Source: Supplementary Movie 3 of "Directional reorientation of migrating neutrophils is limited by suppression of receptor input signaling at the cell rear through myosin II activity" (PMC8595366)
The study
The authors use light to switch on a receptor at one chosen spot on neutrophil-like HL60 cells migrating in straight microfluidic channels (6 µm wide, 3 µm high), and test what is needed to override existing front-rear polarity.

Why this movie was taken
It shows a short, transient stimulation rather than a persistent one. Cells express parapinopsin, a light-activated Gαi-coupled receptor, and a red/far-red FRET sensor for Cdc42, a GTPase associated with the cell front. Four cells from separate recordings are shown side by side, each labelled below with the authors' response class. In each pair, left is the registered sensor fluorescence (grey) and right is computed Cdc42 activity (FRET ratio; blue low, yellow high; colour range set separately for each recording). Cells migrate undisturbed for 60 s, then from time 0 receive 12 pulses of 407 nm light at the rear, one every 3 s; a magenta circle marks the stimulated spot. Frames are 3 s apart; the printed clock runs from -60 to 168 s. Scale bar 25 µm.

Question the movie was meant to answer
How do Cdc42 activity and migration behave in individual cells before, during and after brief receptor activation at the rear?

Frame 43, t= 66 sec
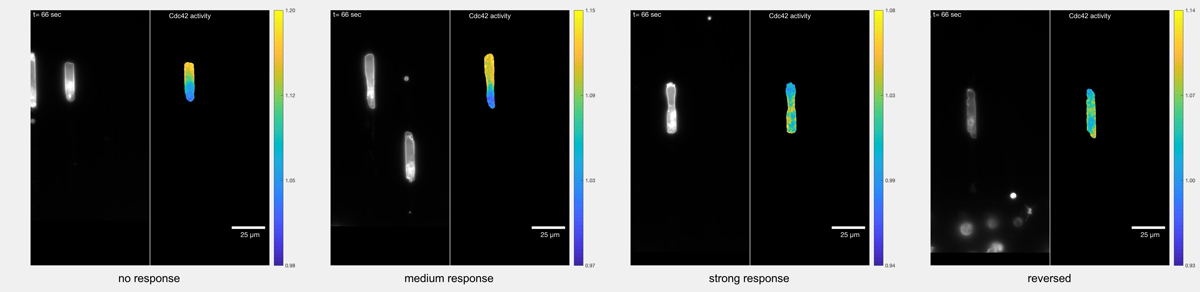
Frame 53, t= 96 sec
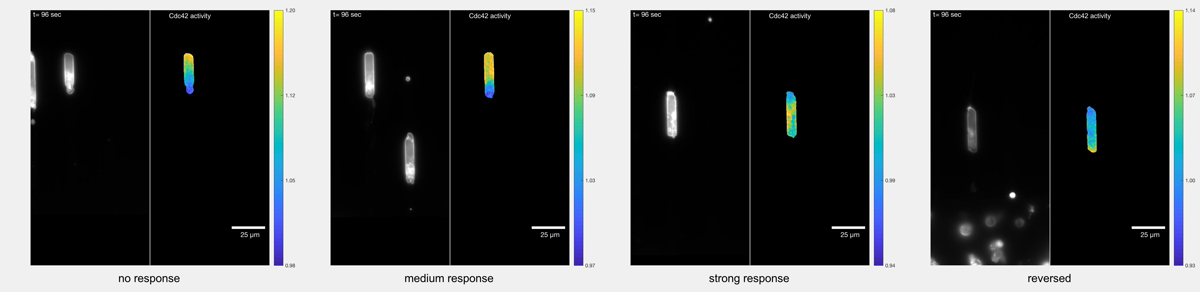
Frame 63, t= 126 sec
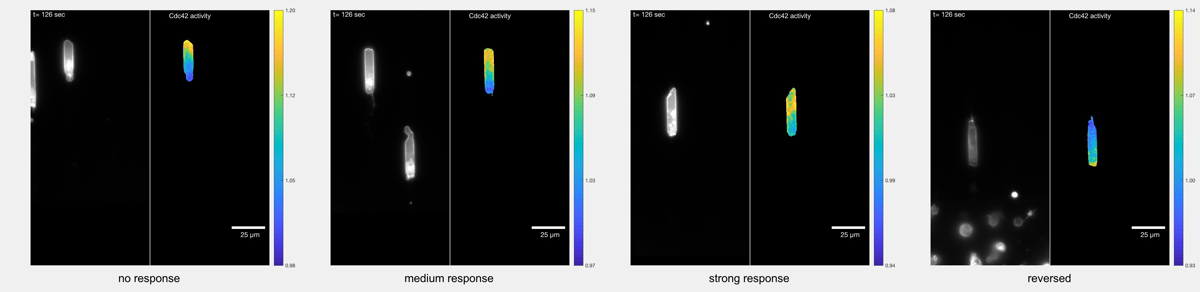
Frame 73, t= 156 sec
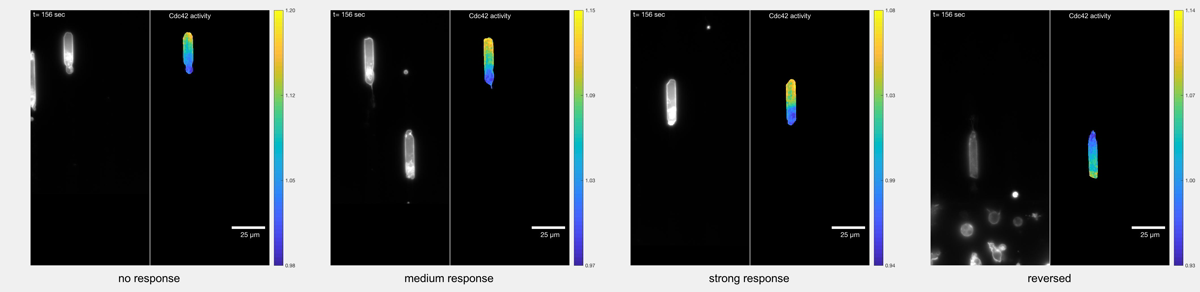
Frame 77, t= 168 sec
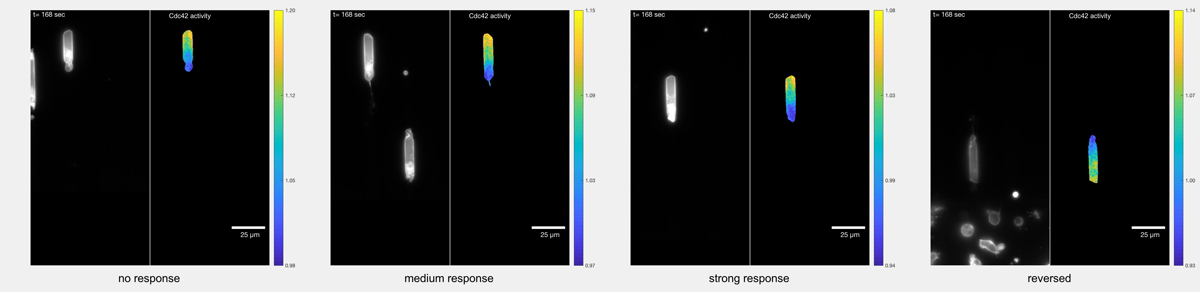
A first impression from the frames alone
A narrow Cdc42 cap supports full speed, while widespread high Cdc42 accompanies a stall. The reversed cell moves near its baseline speed with high Cdc42 confined to a thin leading cap. The medium-response cell has high activity over most of its length, with the correct direction, but barely advances until that zone narrows at about 129-135 s. Absolute ratios cannot be compared between recordings, but the spatial patterns can. Motility may depend on how confined Cdc42 is, or on a rear zone large enough to contract, more than on its amount or direction. This is inference from two cells.

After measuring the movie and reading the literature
Cdc42 zone width does not set speed
One neutrophil-like cell nearly stopped for about a minute with its front signal spread further back than usual, and a reversed cell ran fast with the signal in a thin cap, but the opposite pairings also occur within the same recordings, so the width of the signal zone alone does not set speed.

Whether narrow Cdc42 causes fast movement cannot be tested here: there are six sensor cells in all, no width was manipulated alone, and no cell reports myosin as well.

A crawling neutrophil carries active Cdc42 at its front. The first reader saw one cell creep with high Cdc42 over most of its length while a reversed cell ran well with a thin cap, and proposed that confinement sets motility.

The contrast is there. The medium-response cell falls from 20.5 to 6-8 µm/min at 60-126 s, with a half-maximum zone of 0.64-0.68 of its length against 0.58 before and 0.59 at recovery. A speck and a neighbour in that panel drift up at 90-126 s; relative to them the cell stands almost still, then moves at 12-17 µm/min. The reversed cell runs at about 23 µm/min with zone 0.12-0.24. But the widening is modest and the later narrowing is partly a whole-cell drop in ratio.

The rule fails within cells. At 36-48 s the medium cell had a zone of 0.17 and hardly moved. Fast movement with a broad zone occurs in 5 of 6 cells, slow movement with a narrow zone clearly in 3 of 6. The cap in Movie 1 widened threefold at nearly constant speed. At equal rear and mean Cdc42, depth relates to speed in 0 of 6 cells and above-75% width in 1 of 6.

Rear Cdc42 follows speed in 4 of 6 cells, those that kept or regained their direction, and in neither reverser. That partly fits the authors' 188-cell correlation with front/rear ratio (Fig. 1g). Against it, the medium cell's front-rear difference is no larger at recovery than in the stall, and simple width measures are significant in 2 of 6 cells. Width as a companion of polarity rebuilding is thus an inference. A weak rear is possible: rear myosin dips in medium responders, though one such cell recovered speed with rear myosin still low.

The source paper reports the shallower new front (Fig. 2 legend), shows both cells (Fig. 3a) and plots class speeds and kymographs (Fig. 4; drug versions in Fig. 5). It does not discuss the plateau or relate width to speed in what I read. Elsewhere, gradient extent has been tied to direction and speed in other cells (PMC6240110).

What remains is one stalled cell with an extended plateau, seen once and without a tested cause.

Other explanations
1. Width limits speed (first reader). For: medium cell at 99-150 s, above-75% width against speed rho -0.93; significant whole-record width relations in 2 of 6 cells; late slowing of the reversed cell as its cap widens. Against: mean ratio nearly as good (-0.84), peak at lag 0 so no order; fast and broad in 5 of 6 cells, slow and narrow clearly in 3 of 6; depth independent of rear and mean in 0 of 6. About 12% as a general rule.

2. Too small or weak a contractile rear. For: a medium cell of the myosin line slows (-0.4, -6.7, 1.8, 8.7, then 14.3 µm/min) with rear intensity 238 falling to 185-199; class means dip likewise (Figs 6d, S5c). Against: its speed recovered while rear intensity was still 189; the myosin reversed cell stopped after 60 s with little change (165, 193 front); different cells, raw intensity. About 35%, overlapping with the preferred reading. A blocking test within this cell type (Y27632) exists in the paper but is scored by response class, not by width and speed.

3. Ratio offset widening a fixed-threshold zone. For: uniform dip and jump at 129-147 s. Against: per-frame half-max depth moves too, and the front half is flat in the stall. A contributor to the narrowing only.

4. Field drift. Real in the medium panel at 90-126 s, but it hides the stall rather than making it. An obstacle was not seen; untested.

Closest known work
Nearest: PMC8595366 (source, opened). Same cells; shallower new front and speed-to-ratio correlation. Left as new: one deep, long stall with an extended plateau pointing the right way.

PMC6240110 (opened in passages): spatial extent of Cdc42 and Rac1 gradients governs directionality and speed; sharper optogenetic gradients raise speed. Same idea; differs in adherent cells, imposed gradients, 2D.

PMC6926487 (opened in passages): Dictyostelium failing to restrict active Rac lose polarity and speed. Different GTPase, genetic cause.

PMC8595684 (opened in passages): same toolkit; F-actin and Cdc42 limit Cdc42 spread; no width-speed test in passages read.

PMC10150694 (opened in passages): competing HL60 fronts, Cdc42 and protrusion speed; no width-speed test in passages read.

PMC10553818 (abstract only): Rac negative feedback at HL60 fronts.

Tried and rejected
- Colour clipping, duplicate frames, strong bleaching: not found.
- My earlier statement that drift in the medium panel was small: withdrawn. Speck and neighbour move 5-7 µm/min at 90-126 s.
- My earlier statement that normal speed returns within about one frame of the plateau breaking up: withdrawn; speeds are smoothed over several frames and correlations at lag -3, 0 and +3 s are alike.
- Width as predictor in every cell: above-75% rho from +0.08 to -0.82; significant 2 of 6; half-max depth 0 of 6.
- Rear Cdc42 as predictor in every cell: 4 of 6, fails in both reversers.
- Leading-edge gradient: rho 0.24 to 0.83; p<0.01 in Movie 2, 0.05 in the medium cell, not significant in the other four.
- Half-max depth after reversal correlates with speed at -0.42 and -0.32; not tested against shifts.
- Drift-corrected correlations, joint Cdc42 and myosin, and population test: not run or not possible.
- First correlation script failed, rerun in a check.

